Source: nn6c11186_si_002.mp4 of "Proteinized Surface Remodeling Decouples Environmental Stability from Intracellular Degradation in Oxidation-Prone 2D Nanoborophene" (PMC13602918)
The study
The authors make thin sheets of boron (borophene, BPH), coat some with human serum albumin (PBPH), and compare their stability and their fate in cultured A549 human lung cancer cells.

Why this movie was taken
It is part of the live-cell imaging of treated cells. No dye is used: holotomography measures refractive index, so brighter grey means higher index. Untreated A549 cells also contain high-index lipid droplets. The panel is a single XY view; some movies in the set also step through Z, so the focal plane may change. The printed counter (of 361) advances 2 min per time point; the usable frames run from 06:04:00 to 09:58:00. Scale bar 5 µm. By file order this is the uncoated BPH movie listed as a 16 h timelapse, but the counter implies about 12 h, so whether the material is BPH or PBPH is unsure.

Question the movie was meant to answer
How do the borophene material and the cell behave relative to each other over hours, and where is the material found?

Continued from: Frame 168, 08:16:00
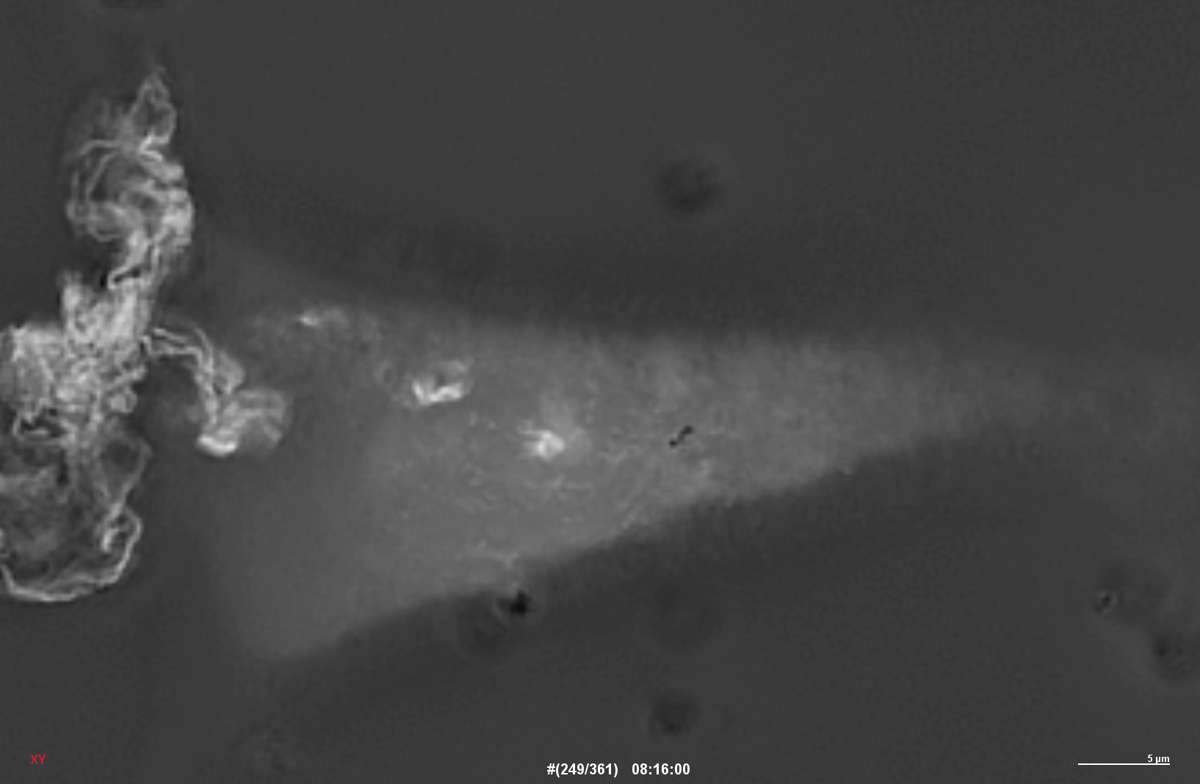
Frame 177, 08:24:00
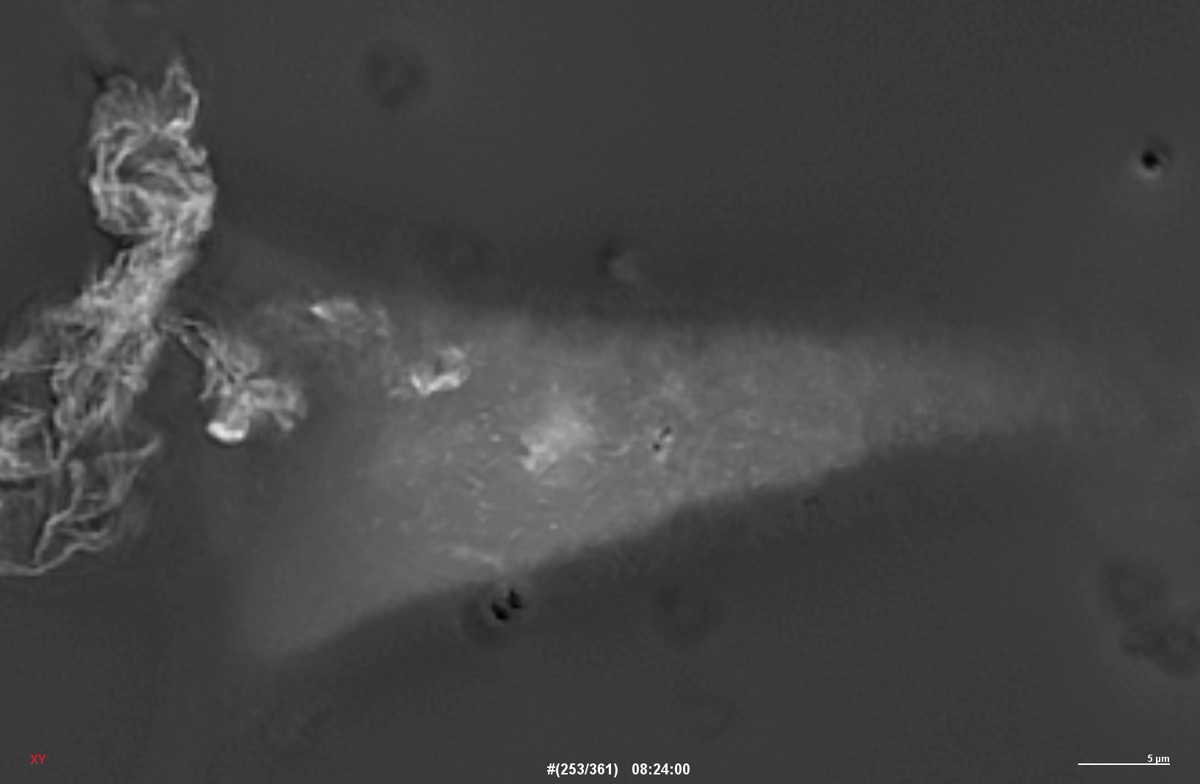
The crumpled mass at the cell's rear rocks upward and toward the cell while the cell keeps its outline. Its dense lobe is replaced by 08:22 with slanting strands that remain at 08:24, resembling the section seen when the focus was lower around 07:22. The dorsal islands stay equally sharp, so the mass has probably risen through a nearly steady plane. The upper column leans about 1 µm toward the cell and the bridge foot shifts by under 1 µm, much less than the free lower part, as expected for a flexible body anchored on the cell.

The dark speck over the arm moves about 1 µm rearward, mostly by 08:18 and again after 08:22. It also turns at every time point, consistent with a flexible tether on membrane that retrograde actin flow pulls intermittently. The lower-flank speck moves only about 0.5 µm, and the dorsal island nearest the nucleus also shifts roughly 1 µm rearward.

The bright cluster above the nucleus begins to slide toward the lower flank by 08:24, off the diffuse glow of the nucleolus, which remains; that makes the patch look wider and dimmer. Short ridges, probably microvilli, keep rearranging around it, but no engulfment is visible.

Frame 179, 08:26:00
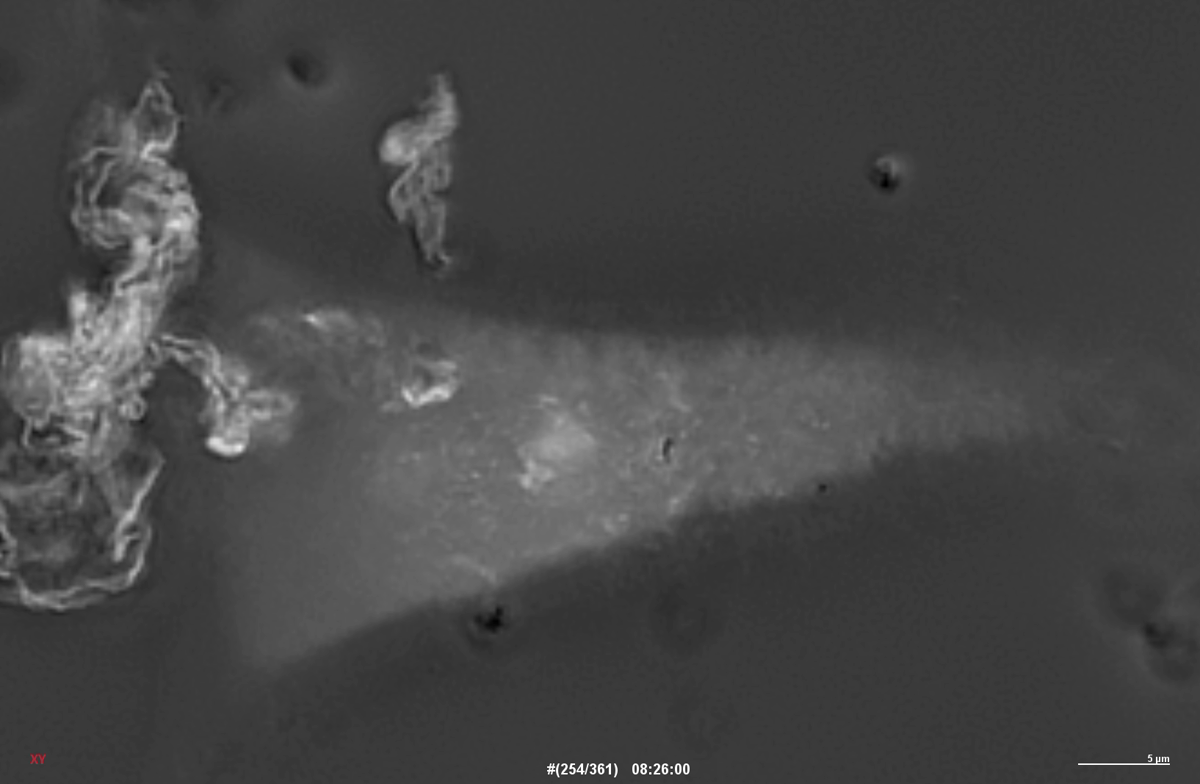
A separate piece of crumpled sheet, about 10 µm long, enters the view beside the cell's upper flank, where nothing like it was visible two minutes earlier. It is the second free sheet to pass, after the larger one at 07:16, and has the same bright, folded texture as the rear mass, yet no membrane stalk joins it to the cell in this plane. An actin ruffle should remain continuous with the cell, so this strengthens the case that all three are external material, possibly borophene. The piece probably drifted in or broke off elsewhere, since the rear mass shows no matching loss; debris from another cell remains possible.

The rear mass rocks back: the dense lobe and lower loop of 08:14–08:20 return almost fold for fold, and the upper column swings about 1 µm away from the cell. Recovery of the same pattern after the slanting strands shows that the mass tilted and was not rearranged.

The cell keeps its outline. The dark speck over the arm turns but hardly travels, while the lower-flank speck moves rearward by somewhat under 1 µm. The bright cluster has now separated from the nucleolus's diffuse glow on its lower-flank side. No engulfment is visible.

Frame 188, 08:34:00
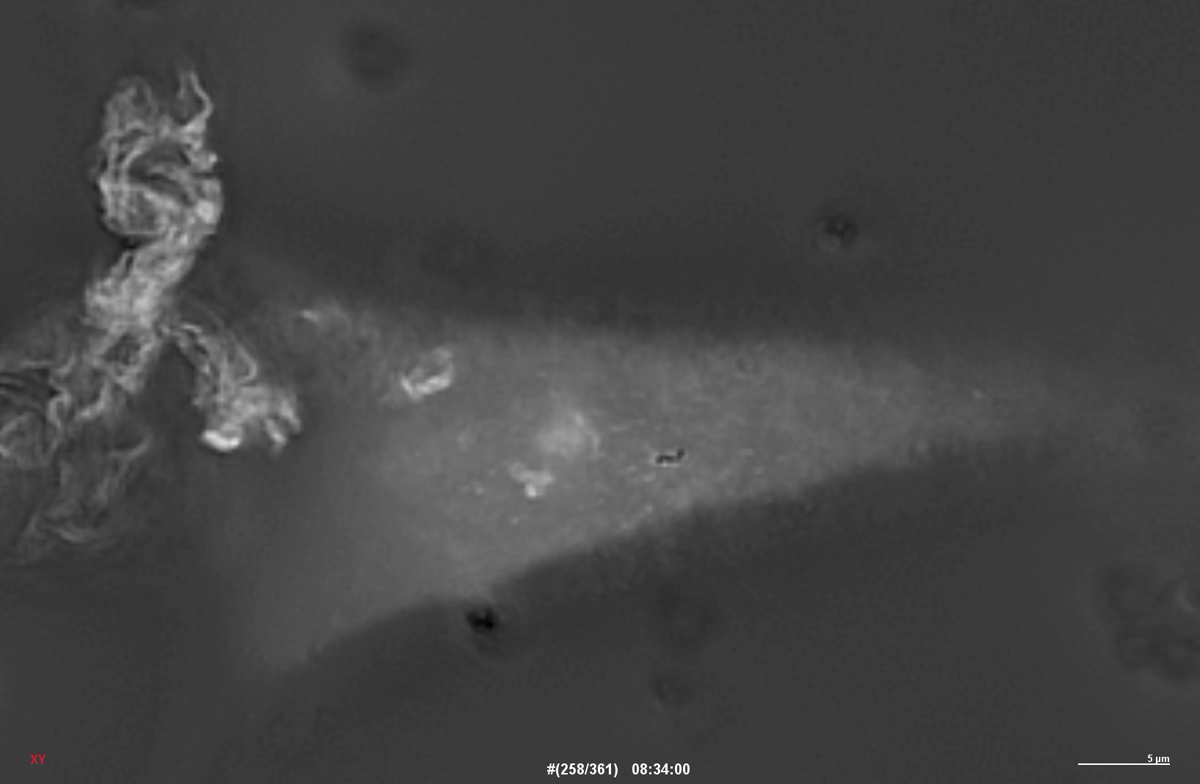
The crumpled mass at the rear makes its largest tilt so far while the cell holds its position. Its section barely changes until 08:30, passes to slanting strands by 08:32, and by 08:34 the lower part is sparse and faint. The upper column leans 1–1.5 µm toward the cell. The dorsal islands and bridge foot stay in focus and the foot moves only about 0.5 µm, so focus alone does not explain this; the mass has probably lifted until the plane catches little more than its lower edge. The fading need not mean material was lost.

The separate piece has left the flank by 08:28, when a blurred sheet, possibly the same one, appears farther away; it then vanishes. This favours free-floating material.

The dark speck over the arm swings forward about 1 µm by 08:28, then returns while turning, so it shows tethered motion without net rearward transport. The compact cluster moves clear of the nucleolus's diffuse glow toward the lower flank. No engulfment is visible.

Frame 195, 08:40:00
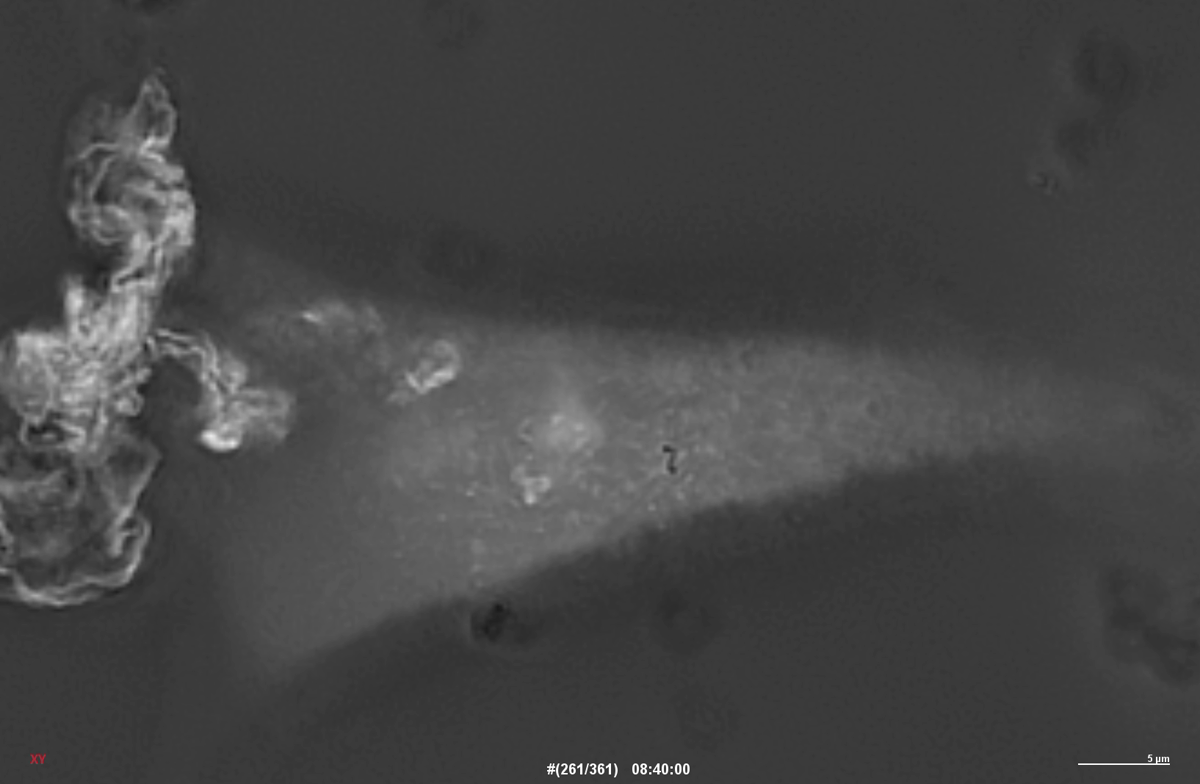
The crumpled mass at the rear swings back to rest while the cell keeps its outline. It passes through its earlier sections in reverse order: slanting strands at 08:36, the open web at 08:38, and by 08:40 the dense lobe and loop of 08:26–08:28. The return of the whole pattern shows that the earlier fading was a tilt out of the plane, not loss or refolding.

The upper column swings about 1.5 µm away from the cell, reversing its recent lean, while the bridge's bright foot stays fixed. Swinging both ways about a fixed foot fits an elastic, anchored body moved by the medium better than steady pulling by the cell, though nothing here measures the force.

The dark speck over the arm turns to lie across it without travelling, so rearward carriage remains stalled. The lower-flank speck shifts about 0.5 µm forward by 08:36, then holds, so its transport is not steadily rearward either.

The compact cluster and the diffuse glow beside it persist, and a short row of bright points, probably microvilli, appears near the lower flank. No engulfment is visible.

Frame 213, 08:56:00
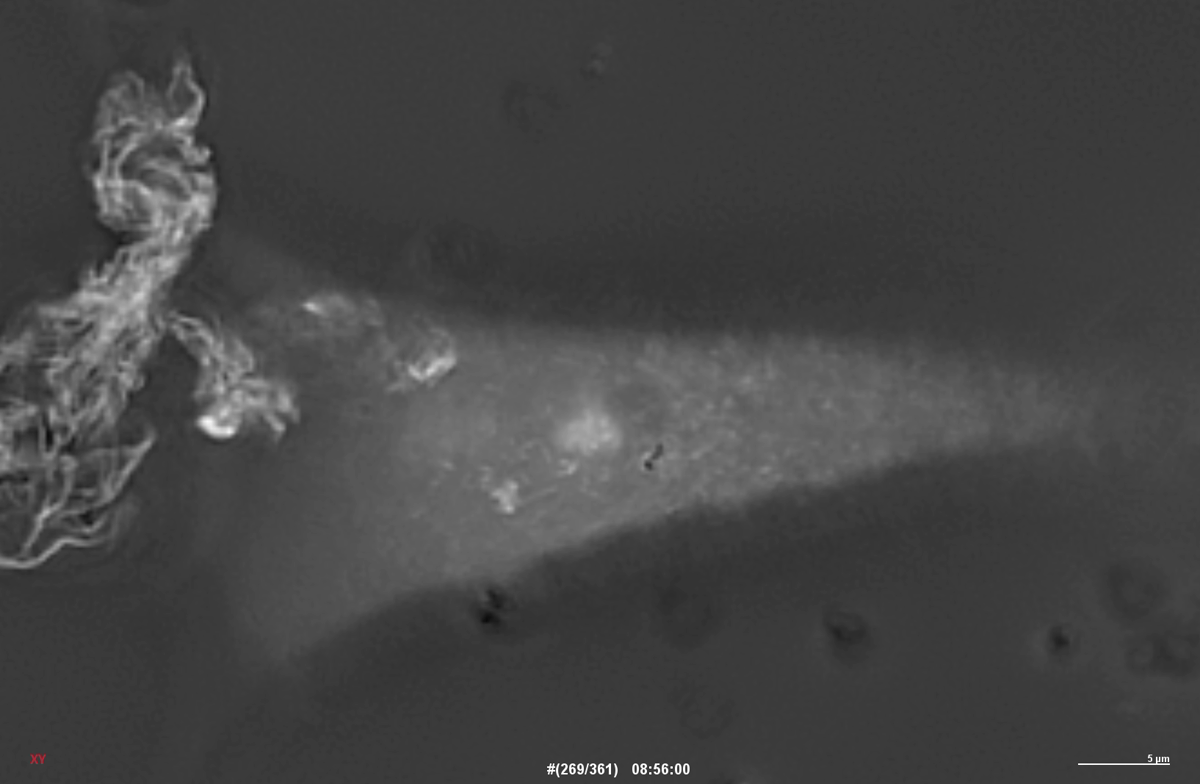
The cell's upper surface resumes rearward transport. The dark speck over the arm travels about 1 µm toward the nucleus, mostly by 08:48, then stalls while it keeps turning. The compact cluster moves about 1.5 µm the same way over much the same period. Their shared direction and timing favour coupling to retrograde cortical actin flow over independent drift. The diffuse glow instead shifts about 1 µm toward the arm and becomes more distinct. It lies where the larger nucleolus was last resolved or slightly ahead of it, so it is probably the blurred nucleolus or the cell's raised top over a nucleus still creeping forward, and not part of the cluster.

The rear mass rocks repeatedly: its section alternates between the dense lobe and the open web, shows the web most clearly at 08:46 and 08:52, and by 08:56 reaches the slanting strands again as the upper column leans just over 1 µm toward the cell. The bridge foot moves less, again fitting an anchored, flexible body.

Other specks come and go; one lies beside the lower rear edge only at 08:50, so it shows no lasting capture. No engulfment is visible.

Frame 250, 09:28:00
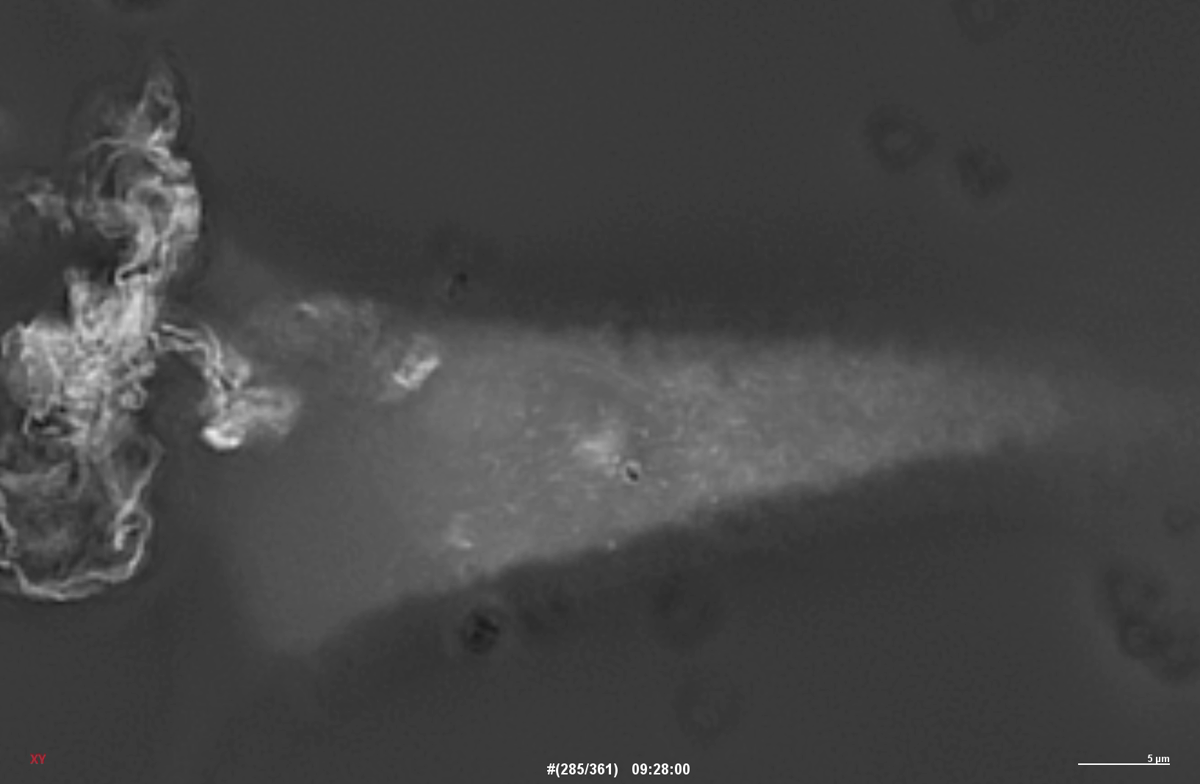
The cell's upper surface keeps moving attached features rearward, but not in step. The compact cluster barely moves until 09:10, then travels about 3 µm toward the rear and lower flank by 09:28 while loosening and fading. The dark speck over the arm stays stalled, turning, until 09:22, then advances about 1 µm by 09:28. This weakens my earlier idea of shared transport; local variation in actin flow or membrane attachment is now likelier. The speck's new ring-like outline could be an end-on view or a focus change, and does not show enclosure.

The rear mass keeps rocking through the same few sections: the web at 08:58–09:00, a partial return of the slanting strands at 09:02, the dense lobe at 09:12–09:14, the web at 09:18–09:22 and the lobe again from 09:24. Patterns first seen about 08:00 recur in detail, so its internal folds have hardly changed in over an hour. The bridge foot stays fixed on the cell's rear. A faint textured patch beside the upper column at 09:28 was not there at 09:26 and is probably a drifting fragment.

A speck over the nucleus at 09:22 is gone by 09:28, so it shows no lasting capture. The cell largely keeps its outline.

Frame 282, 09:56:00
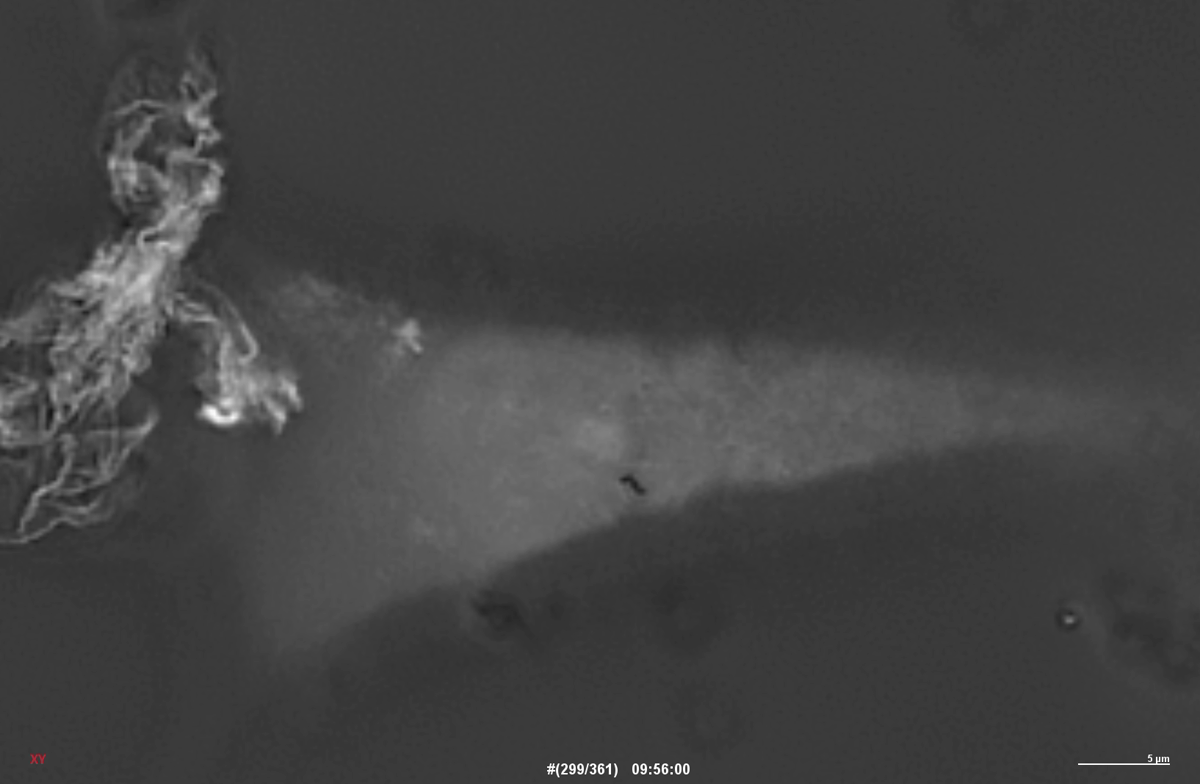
The crumpled mass at the rear tilts sharply at the end of this interval while the cell largely keeps its position. Focus rises within the 09:32 time point: the surface ridges and dorsal islands fade and the mass shows a higher section, a dense lobe with a long fold below it. The mass then largely holds that section to 09:54, apart from a brief shift at 09:48. By 09:56 the upper column has swung about 1 µm toward the cell and the lower part has become slanting strands, much as at 08:36 and 08:56. The bridge foot moves less than 1 µm. Repeated swings about a held foot fit a flexible, anchored body moved by the medium better than cell pulling.

The dark speck over the arm keeps turning, stays within about 1 µm and ends slightly nearer the lower flank, so the advance I reported at 09:28 was not sustained. At 09:32 it is a small dot in the lower plane and a solid rod in the higher one, so its ring came from depth or orientation and gives no evidence of enclosure.

A bright patch on the lower flank appears only at 09:38 and could be a brief ruffle or passing material. No engulfment is visible.

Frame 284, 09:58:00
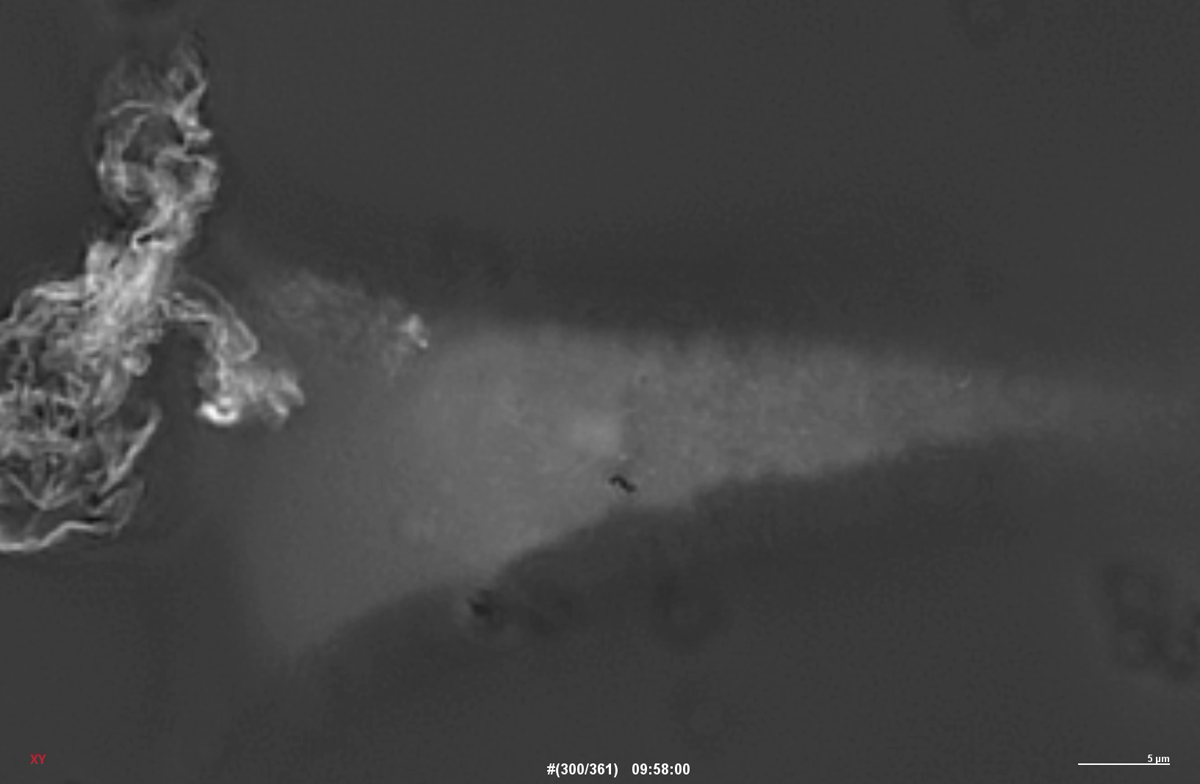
The crumpled mass at the rear swings back about its hold on the cell. Within two minutes the slanting strands give way to the dense web with a looped lower border, almost exactly the pattern seen at 08:52, and the upper column returns by about 0.5 µm. The bridge's bright foot stays essentially fixed. A fold pattern that reappears after an hour fits an anchored, elastic body that rocks in height, and not actin ruffling or refolding; its identity as borophene remains likely but untested.

The dark speck over the arm turns, looks more bent and moves about 0.5 µm toward the rear; the lower-flank speck moves similarly. Given their earlier reversals, this does not establish renewed actin-driven transport. A bright-cored speck off the lower flank disappears, probably by drifting away or out of focus.

The cell keeps its outline without blebbing or rounding. The material followed here still appears to lie outside or on the upper surface; no engulfment is visible, but this plane cannot exclude uptake deeper in the cell.

